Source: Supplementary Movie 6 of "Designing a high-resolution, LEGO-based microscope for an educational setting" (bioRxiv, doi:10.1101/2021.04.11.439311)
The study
The authors build a light microscope from LEGO bricks and low-cost lenses, measure its optical performance, and propose simple biophysics experiments for children and teenagers, including filming small swimming organisms.

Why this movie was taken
It is one of the example experiments on swimmers. Artemia (brine shrimp) eggs from a pet shop were put in water; 2-3 days later, after hatching, a drop was placed on a slide under a glass cover slip. It is a single transmitted-light view, lit from below by an LED, listed as taken with the low-magnification objective and recorded by a smartphone camera. There is no fluorescent marker; the yellow colour is not a label. The printed scale bar reads 100 µm. No clock is printed, and the frame interval is not stated. Unsure: the caption names Artemia, but the file order and the printed scale bar leave some possibility that this is the companion pond-water movie (high-magnification objective). The black corners and the small background objects are not identified in the paper.

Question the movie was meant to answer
How does the organism move through the water?

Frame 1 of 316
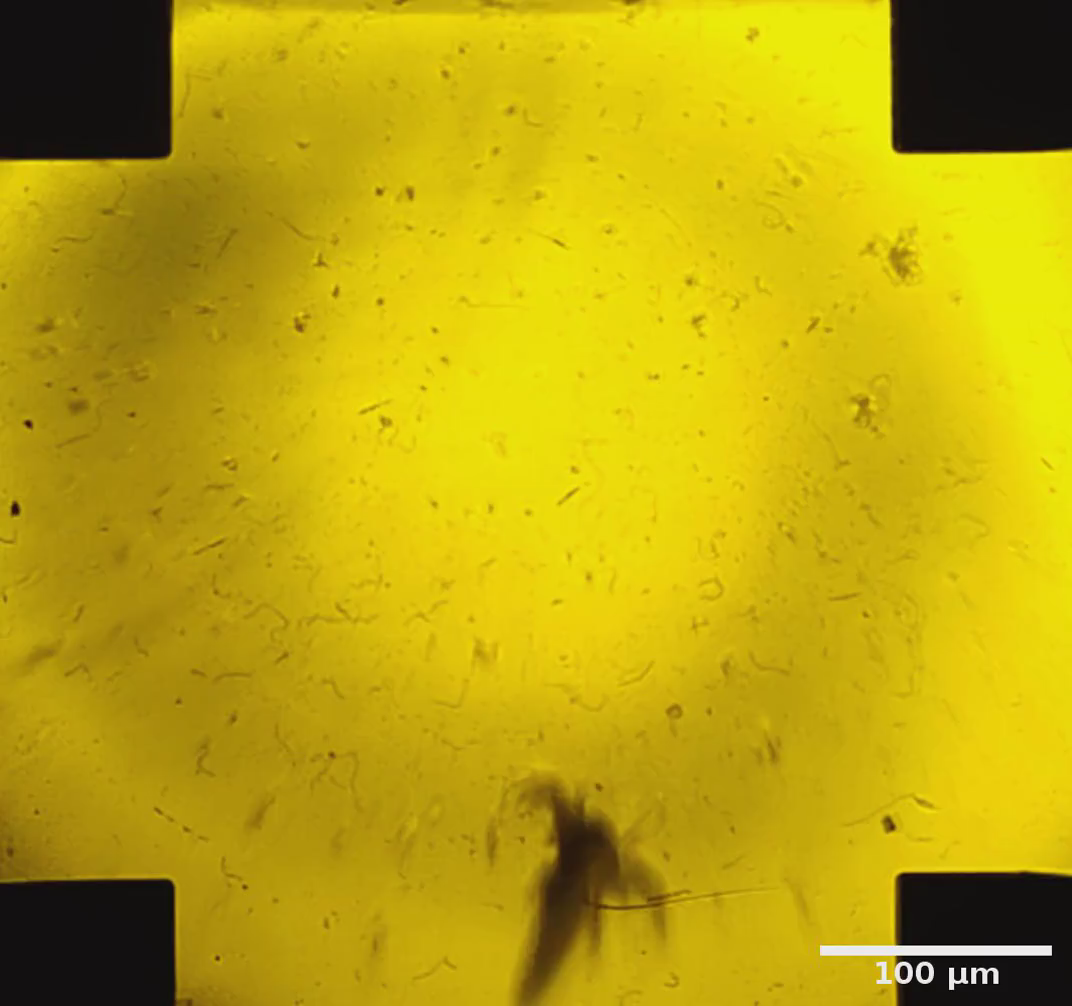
The swimmer is probably a brine shrimp nauplius, a larva with a head, a tapering limbless trunk and three pairs of head appendages. In Artemia at this age, the large second antennae are the oars, driven by striated muscle against a flexible cuticle. In copepod nauplii, which share this body plan, the bristles spread like a fan on the power stroke and collapse on recovery, and there is almost no coasting (PMC3480368), so a stroke that simply retraced itself would gain little. The movie can test whether this larva also advances in pulses tied to its beats.

Here the larva has its broad, appendage-bearing end toward the middle of the field and its narrowing trunk toward the near edge. One limb appears to curve at the front and another trails backward along the flank, consistent with oars caught within a stroke, but their blur could be motion or defocus, and one frame cannot give direction or phase. The body is dense enough to block the light, probably from thickness and remaining yolk. Even with its limbs, the visible part spans only about 100 µm by the printed bar, whereas Artemia nauplii average about 430 µm (PMC1687188). The bar is probably the error: in the companion high-magnification movie, a 100 µm bar fills almost the same share of the field. Faint streaks beside the larva may be particles moving in its flow.

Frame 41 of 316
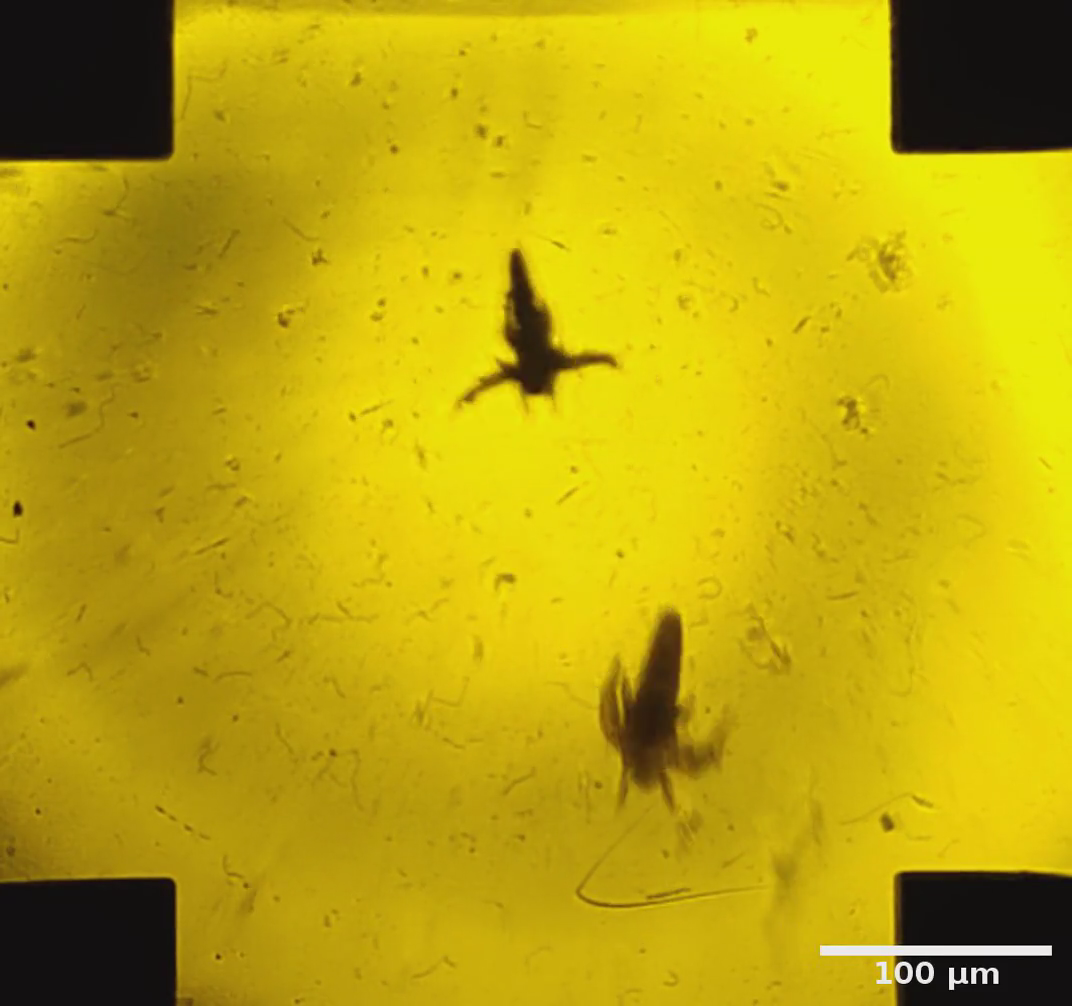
The larvae row head-first and can steer sharply, and the first larva does so twice in the same rotational sense. Within the first dozen frames it turns clockwise from heading inward to heading for the near edge. It slips partly out of view, comes back head-first, and then makes a second clockwise about-face (frames 28–41). Each turn fits within a body length or two. While it lies crosswise its two second antennae often look unequal, so it probably steers by uneven strokes, although a rolling body could look the same.

A second larva enters from the far edge, head leading. Its second antennae alternately curve back and reach forward: the body gains about half a length with them back and slips by up to a third with them forward (frames 34–41). Its poses alternate almost frame to frame, so whole beats could still be skipped. The trunks stay straight, so the limbs supply the thrust.

Short first antennae ahead of large oars and a limbless trunk strengthen the Artemia reading. The streaks I suggested were flow tracers mostly stayed put after the larva left.

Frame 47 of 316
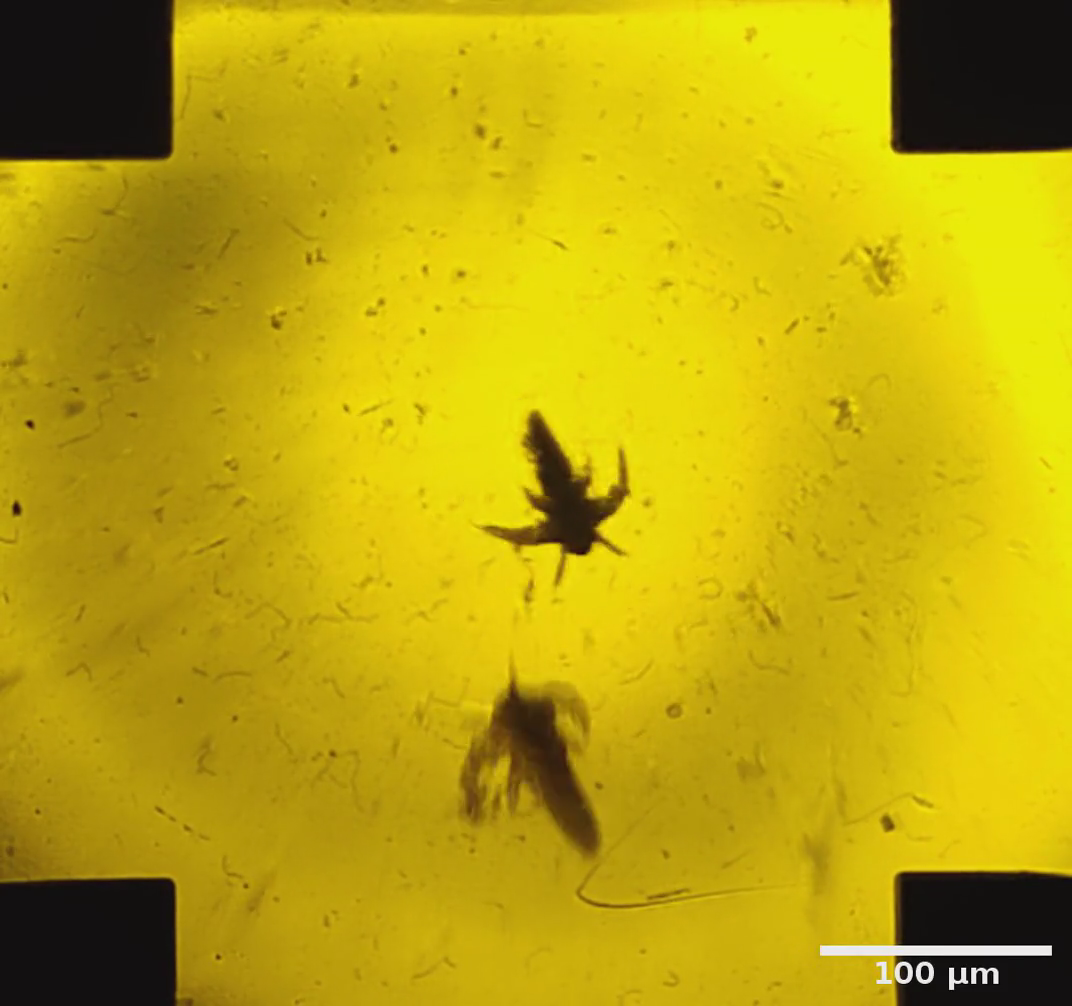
The larva in mid-field is rowing in pulses, and each recovery costs it some ground. When its second antennae sweep back, the body jumps ahead by roughly a third to almost half its length; when they reach forward again it gains little, and once it slides back about a quarter of a length along its own axis. This is what viscous drag predicts, as the returning limbs push water the wrong way and inertia barely carries the body through. Net progress survives because the two half-strokes are unequal, probably through bristles that spread on the power stroke and fold on recovery, too fine to see here. Poses nearly alternate frame to frame, so the true beat rate may be aliased.

The nearer larva reverses again, swinging from the near edge to face inward almost on the spot. It rotates in bursts, with a near-pause midway, and its antennae often look unequal, supporting stroke-by-stroke steering, though roll and blur remain possible. What triggers the turn is not visible.

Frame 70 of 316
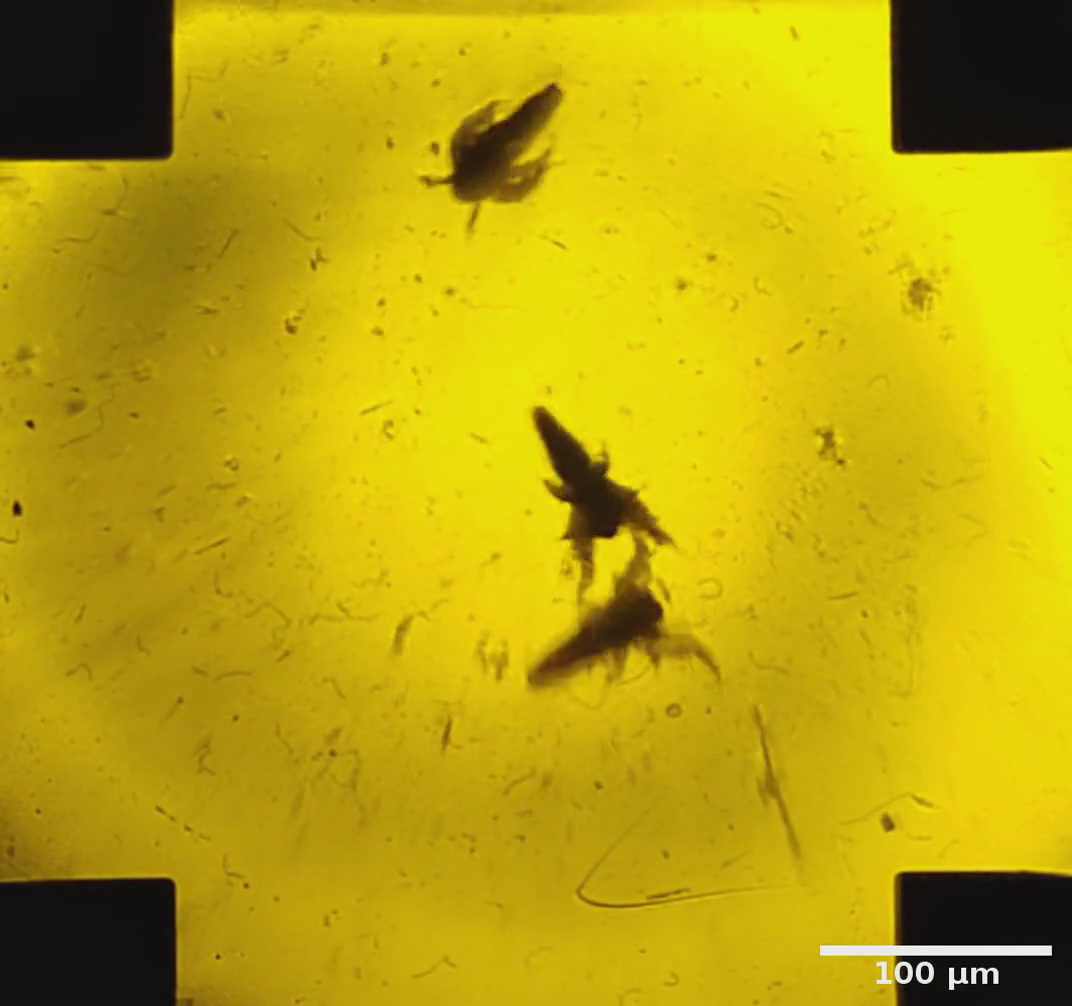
The third larva now gives the clearest view of the beat. Between frames 59 and 72 its second antennae alternate, frame by frame, between curved back and reaching forward. Each time they are back it has gained roughly 0.55–0.85 of a length, and each time they are forward it has slipped by 0.25–0.45. It therefore keeps only about half of each advance, as expected when viscous drag stops the body at once. Copepod nauplii also move backward on recovery, by 0.15–0.5 lengths in one species (PMC3480368). This larva enters head-first from the far corner, veers toward that edge, then swings back toward mid-field.

Two other larvae meet almost head to head, rowing without getting past each other. The mid-field larva keeps its head near one spot while its trunk swings from side to side, so its strokes turn it rather than carry it forward. One of its second antennae sweeps back and returns while the other often stays pointed forward, which fits uneven strokes, although its turns do not follow limb pose cleanly. Contact or the neighbour's flow may also push it, but the nearer larva is blurrier and may lie at another depth. That neighbour also slips back as its antennae swing forward.

Loose clumps shift near the swimmers while most particles stay fixed, so my earlier doubt about tracers applies only to attached debris.

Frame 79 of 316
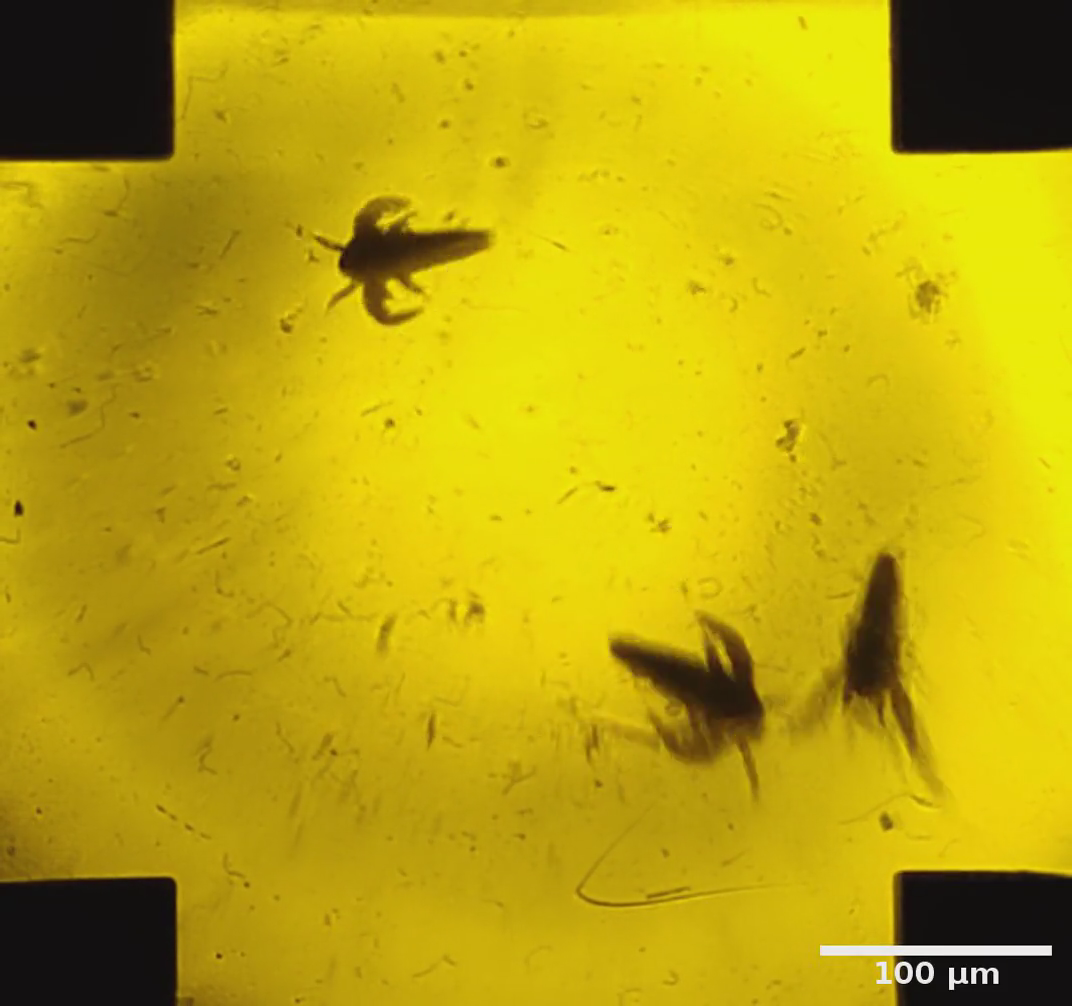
The head-to-head standoff breaks because the nearer larva turns away, swinging about 125° clockwise and rowing off ahead of its neighbour. Its trunk crosses the other's head in projection without either body visibly recoiling, so they may lie at different depths. It surges as its second antennae sweep back, then slips when they swing forward. The mid-field larva, nearly stalled until then, leaps half a length or more on backward sweeps and follows, veering toward its neighbour.

A loose fibre ahead of them starts to rotate just as the nearer larva's forward antenna tip reaches its end (frame 72), so the limb probably knocked or hooked it. It is then carried back along the mid-field larva's flank. The net push is rearward, as rowing requires, but contact cannot be separated from flow.

The far larva slips back several times and advances in steps. It curves with antennae that often look nearly symmetric, so steering probably does not need a large visible left-right difference; small differences in bristle spread or timing could suffice.

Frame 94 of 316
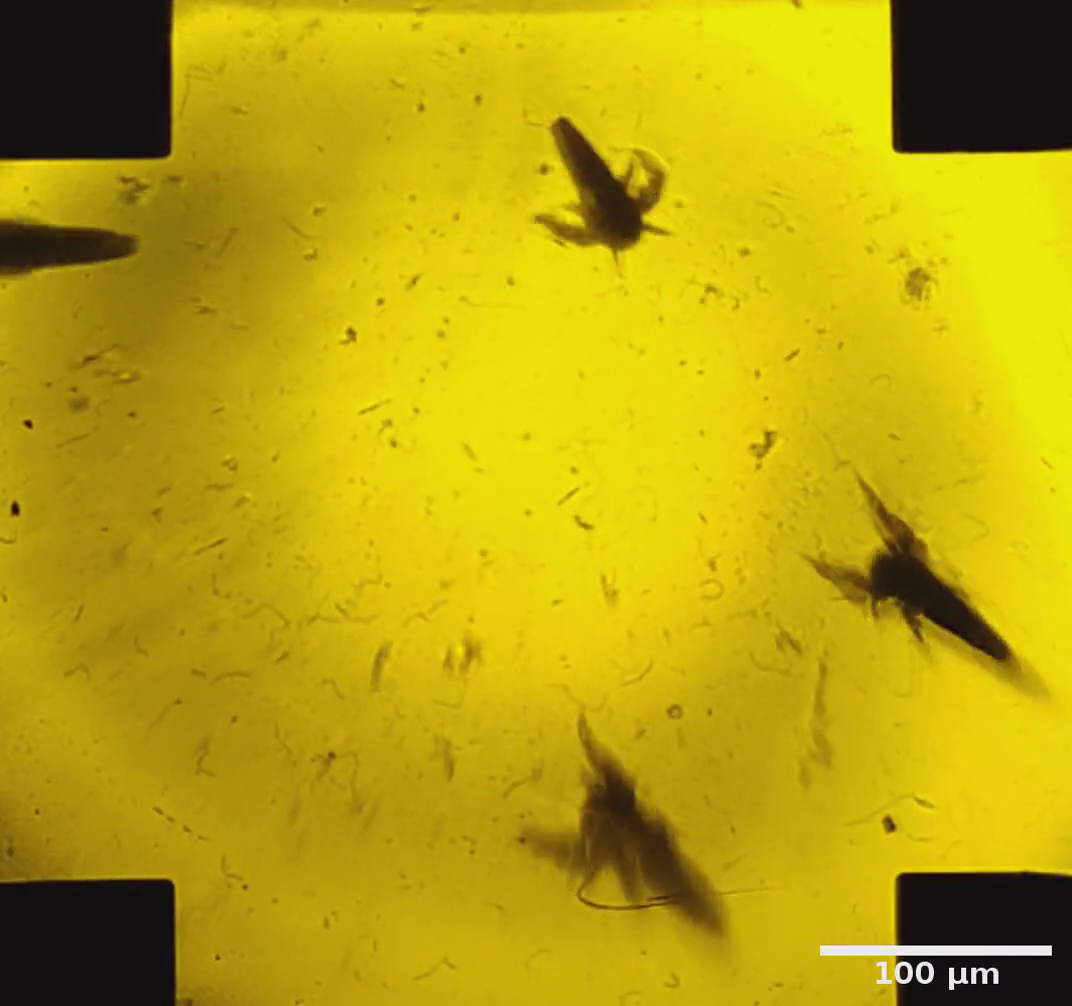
The mid-field larva breaks off from its neighbour, so the pursuit I suggested did not last, and the two now turn in opposite senses. The mid-field larva pivots about 135° anticlockwise: its head first stays nearly in place while its trunk swings a quarter-turn, then it rotates further and ends facing back across the field. Its trunk remains straight and its second antennae often look unequal, which again points to uneven oar strokes, although the bodies briefly overlap.

The neighbour blurs at the near edge, comes about clockwise by a similar angle and advances inward again. Opposite turns side by side suggest that each animal sets its own stroke balance rather than being turned by a shared current.

The far larva rows out of view in steps, its antennae alternating between reaching out and sweeping back. Its heading wobbles from beat to beat, yet its course stays roughly straight, so small left-right errors probably cancel. Another larva rows in head-first from the far edge.

The loose fibre is drawn toward the pivoting larva while a round particle beside it barely moves, so it may be snagged rather than simply tracing flow.

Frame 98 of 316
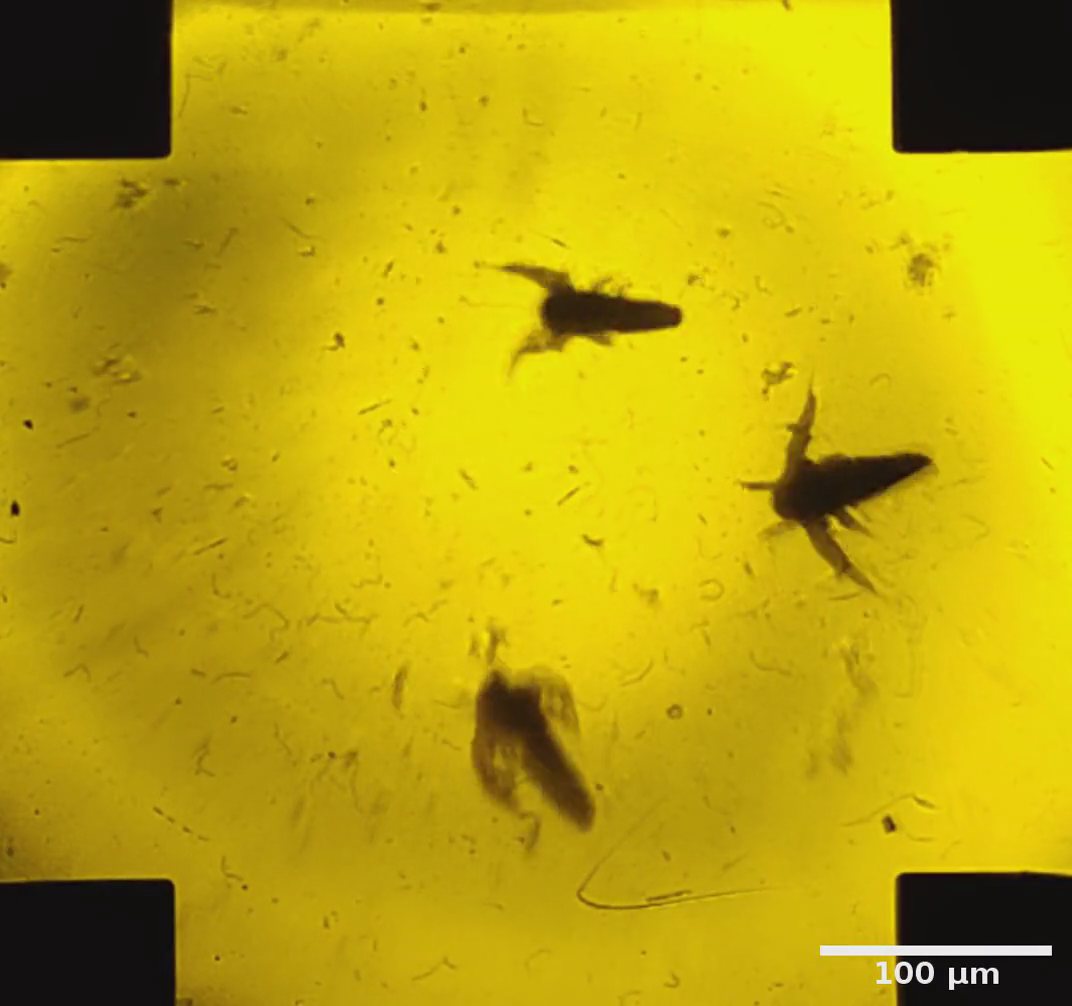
The larvae keep steering while rowing. The newcomer from the far edge swings about 125° clockwise, from heading inward to crosswise, without halting. It lunges as one second antenna sweeps back while the other stays out, then slips a little as both reach forward.

The larva that had just pivoted veers again in the same anticlockwise sense, by about 60°. Its outer antenna first sweeps farther back than its inner one, which fits uneven rowing. The turn then continues with that limb already forward, however, so a beat may have gone unsampled. Its head slips back about a third of a length on this recovery, then regains the ground.

This larva now gives the clearest link between limb and water: a clump at the tip of its forward antenna is flung outward and rearward, roughly half a body length, as that limb sweeps back. Nearby specks barely move, so direct contact or very local flow is likely. The blurred larva's trunk swings aside and back as it advances. The long fibre beneath it stays behind, so this animal is not towing it.

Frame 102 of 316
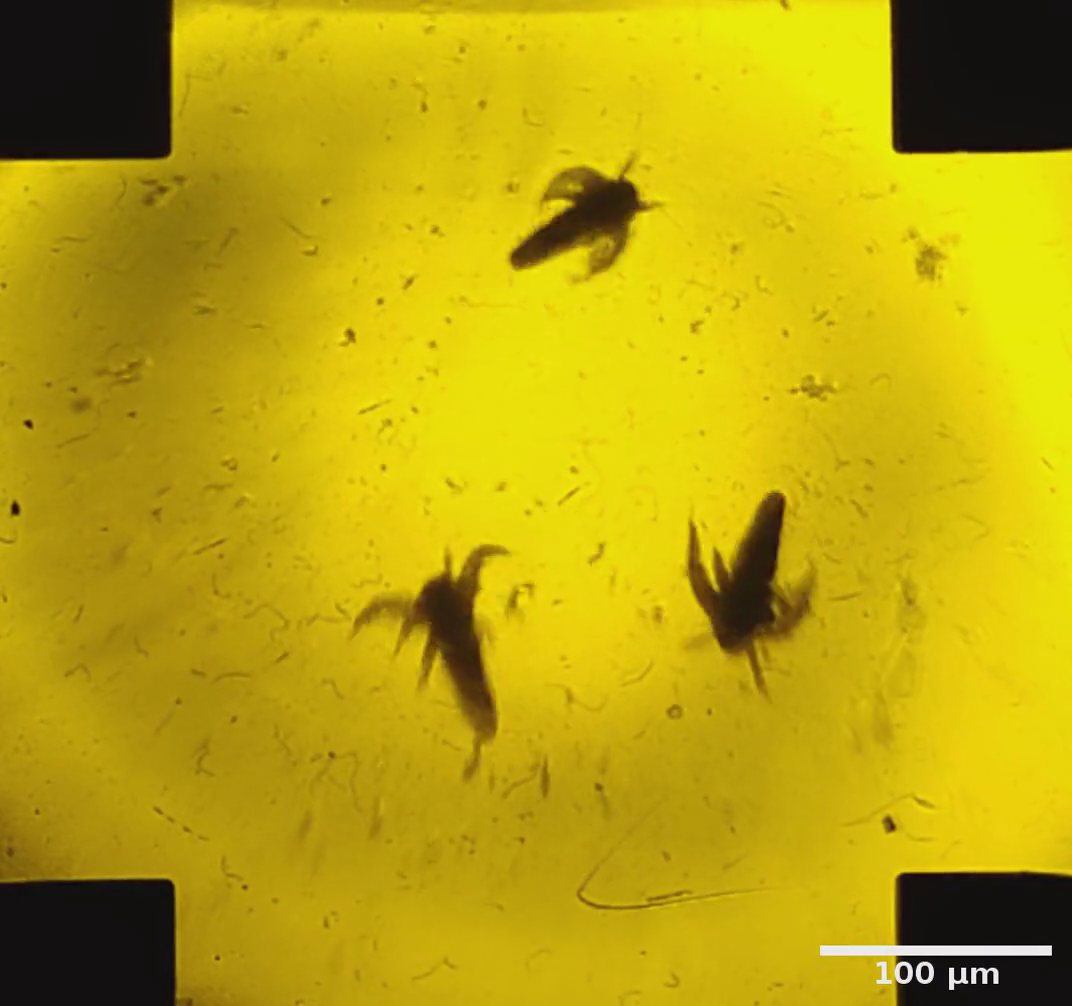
The newcomer from the far edge completes an about-face, turning another 150° or so in the same clockwise sense and heading outward again. Its head first stays nearly in place while its trunk swings a quarter-turn; the outer second antenna then lies curved back while the inner one still points forward, as uneven rowing predicts. A later turn of about 40° comes with both limbs swept back and looking similar, so visible asymmetry again explains only part of the steering.

The larva beside it veers toward the near edge, then gives a clean rowing sequence: it lunges roughly three-quarters of a length with limbs swept back, slips about a tenth on recovery, and lunges half a length on the next sweep. The slip may be understated, because every third interval in this part of the movie captures less motion. The clump it passed shifts, then stops once the larva leaves, which fits brief, local stirring, although distant clumps also drift.

The blurred larva sharpens as it rows inward, so it is probably moving through depth into focus.

